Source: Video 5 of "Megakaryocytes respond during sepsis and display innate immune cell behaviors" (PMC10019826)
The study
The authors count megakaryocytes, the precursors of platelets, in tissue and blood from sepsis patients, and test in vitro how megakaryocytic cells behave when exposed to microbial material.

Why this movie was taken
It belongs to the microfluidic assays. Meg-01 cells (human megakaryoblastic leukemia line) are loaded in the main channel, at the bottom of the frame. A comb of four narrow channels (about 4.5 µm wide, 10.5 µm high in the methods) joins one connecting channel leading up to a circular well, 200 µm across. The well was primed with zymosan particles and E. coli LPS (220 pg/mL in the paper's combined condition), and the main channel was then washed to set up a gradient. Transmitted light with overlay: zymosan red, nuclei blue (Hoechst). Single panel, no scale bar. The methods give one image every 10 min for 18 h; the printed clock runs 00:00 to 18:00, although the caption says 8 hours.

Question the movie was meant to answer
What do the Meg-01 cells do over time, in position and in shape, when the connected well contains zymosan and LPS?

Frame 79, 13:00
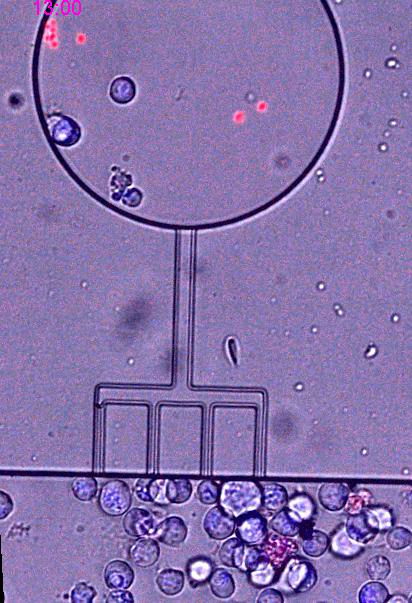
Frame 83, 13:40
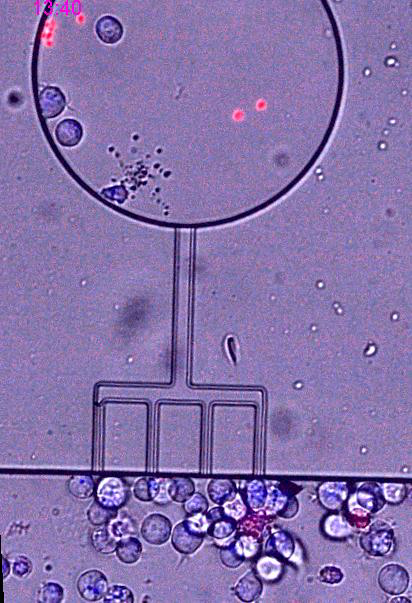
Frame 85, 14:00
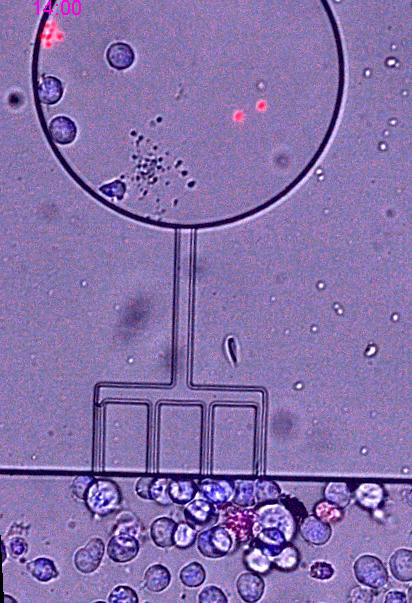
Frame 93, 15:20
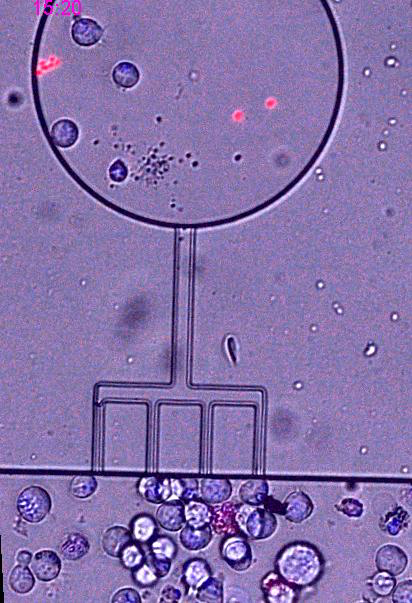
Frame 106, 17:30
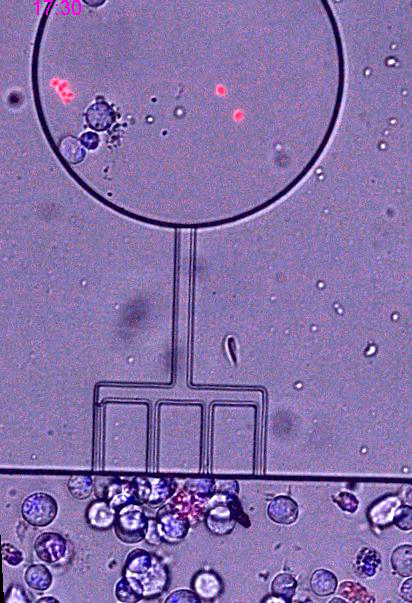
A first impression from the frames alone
A migrated Meg-01 cell becomes radial rows of Hoechst-negative beads plus one compact nuclear remnant that persists for about 5 h. Seen: an intact cell at 12:20 is a bead cluster by 12:40. By 13:40 it is a cloud with some radial rows, beside a single small Hoechst-positive body. That body neither fragments nor fades visibly by 18:00, and some rows hold for over an hour. Known: proplatelet-producing megakaryocytes leave a denuded nucleus and beads on strings, while apoptotic cells often fragment the nucleus and can also form beaded strands. Inference: one compact unfragmented nucleus with orderly anucleate beads keeps a platelet-like release open, but a condensed nucleus is equally compatible with death.

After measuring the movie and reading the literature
One cell sheds DNA-free beads, keeps nucleus
One of the four megakaryocyte-like cells seen in a well with zymosan and LPS broke up within about an hour into a cloud of roughly 3-micrometre beads with no detectable DNA stain, and left one smaller, DNA-containing body that stayed in one piece for the remaining five hours.

Megakaryocytes can shed platelets and leave a bare nucleus, or die by ordinary apoptosis. The movie has no marker that decides between them and no unprimed control was found, so cause and mechanism are untested.

What is seen concerns one cell: 1 of 4 in the well. It is whole at 12:20, blebbing at 12:30, a bead cluster beside a rounded body by 12:40, and a spread cloud by 13:30-13:40. Beads are about 2.4-3.1 um, 31-46 per frame. Over 667 bead observations their Hoechst equals blank well (-0.38 against -0.07), while the remnant reads 38-47. No bead-sized positive control exists inside this movie, so weak DNA could hide. The remnant stays a single body for 5 h 20 min.

Several measurements weaken the claim. One measure of total Hoechst shows no clear fall, but another falls about 32%, mostly early. Shrinkage is about 30% in volume against the same cell at 12:20, and extra brightness rests on 6 of 16 usable reference outlines from one cell. Rows are visible at 13:30-14:00, but alignment exceeds chance in only 1 of 30 frames; the test found four planted rows in 35 of 40 trials and two in only 11. Only 12-47% of beads stay near an earlier position, though that is above chance. The 'second crosser' label is not secure. At 17:30 the cloud comes to lie beside a neighbouring cell, a step the first reader missed; flow is not excluded.

I favour apoptotic disassembly (about 65%). Apoptotic monocytes also shed DNA-free beads while DNA stays in the cell body, so these beads do not favour platelets; but the passages I read do not mention megakaryocytes. Against it, the nucleus never fragments. Platelet-like release (about 23%) remains open and can overlap with apoptosis. The cell is small for a proplatelet-stage Meg-01 cell, though within the published range.

Bead release occurs in 2 of 5 other movies, with one main nucleus in 1 of 5; in file Video_6 DNA is broken among the beads. These are single events, not a condition effect.

The paper reports this event: the Video 5 caption says 'connecting platelet-like particles', the text 'platelets or vesicles'. I viewed Figures 3 and 5; neither shows this cloud. What is left as new is small: the remnant's persistence and the lack of detectable DNA in the beads of one cell.

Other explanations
1) Platelet-like (proplatelet-type) release leaving a bare nucleus, about 23%; it can overlap with apoptosis (review). For: lineage, 2.4-3.1 um beads, no DNA seen in beads, nucleus in one piece, some bead positions persist, short rows by eye, authors' wording. Against: no smooth shaft before beading at 10-min sampling (short-lived ones could be missed); row order not above chance; cell 17.3 um, near the stage-1 Meg-01 median of 18 um, while proplatelet-like cells have median 81 um, although their range of 7-205 um includes this size.
2) Necrotic or pyroptotic lysis, about 7%. For: zymosan and LPS present; possible early Hoechst drop. Against: discrete beads and a compact nucleus for hours; no diffuse chromatin seen.
3) Beads are zymosan, bacteria or other debris, under 2%: zymosan is red and the beads arise where the cell was.
4) Not exclusive with the above: beads hold weak DNA hidden by the display cut-off, about 10-15%. No in-movie bead-sized positive control was run.
5) Trigger: zymosan/LPS, channel squeezing or chance death cannot be separated; 3 of 4 cells in the same well stayed whole.

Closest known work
Nearest: PMC10019826 (source, opened in passages) reports this very event as platelet-like particle budding, and calls a sister event apoptosis. Left as new: for this 1 cell, no detectable Hoechst in the beads and one DNA body for 5 h 20 min.
PMC4490561 (opened in passages): apoptotic THP-1 monocytes make beads-on-a-string; DNA stays in the cell body. Same: DNA-free beads beside one DNA body. Differs: monocytes, known apoptosis trigger, 2-min imaging with visible strings, seen in about 45% of blebbing cells.
PMC10728061 (opened in passages): Meg-01 proplatelet-like structures and platelet-like particles. Differs: serum synchronisation, particle function tested, no well or zymosan/LPS.
PMC9845629 (opened in passages): review linking megakaryocyte apoptosis and platelet shedding; cites Clarke 2003, 'Compartmentalized megakaryocyte death generates functional platelets', not openable.
PMC4397066 (not opened, abstract opening only): actin inhibition, proplatelets and apoptosis.

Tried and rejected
Blue channel alone as Hoechst: mostly transmitted light, so blue minus green was used with device walls as zero. Per-frame small-object blue in a check: p90 reached 16-54 in several frames up to 86, from an unmasked pass that could include fragments on cells and the remnant; the masked bead measure in a check replaced it, but individual blue fragments before frame 83 are not excluded. Radial order: not above chance, limited power. Rigid cloud motion: best single shift matches 16-35% of beads, so not a rigid raft. Condition effect on bead DNA: rejected, one event each, different devices and overlays. 'Half volume' and 'brighter' from my first draft: narrowed, one reference cell and 6 of 16 usable outlines. Could not be run: death and platelet markers, unprimed well, finer time steps.

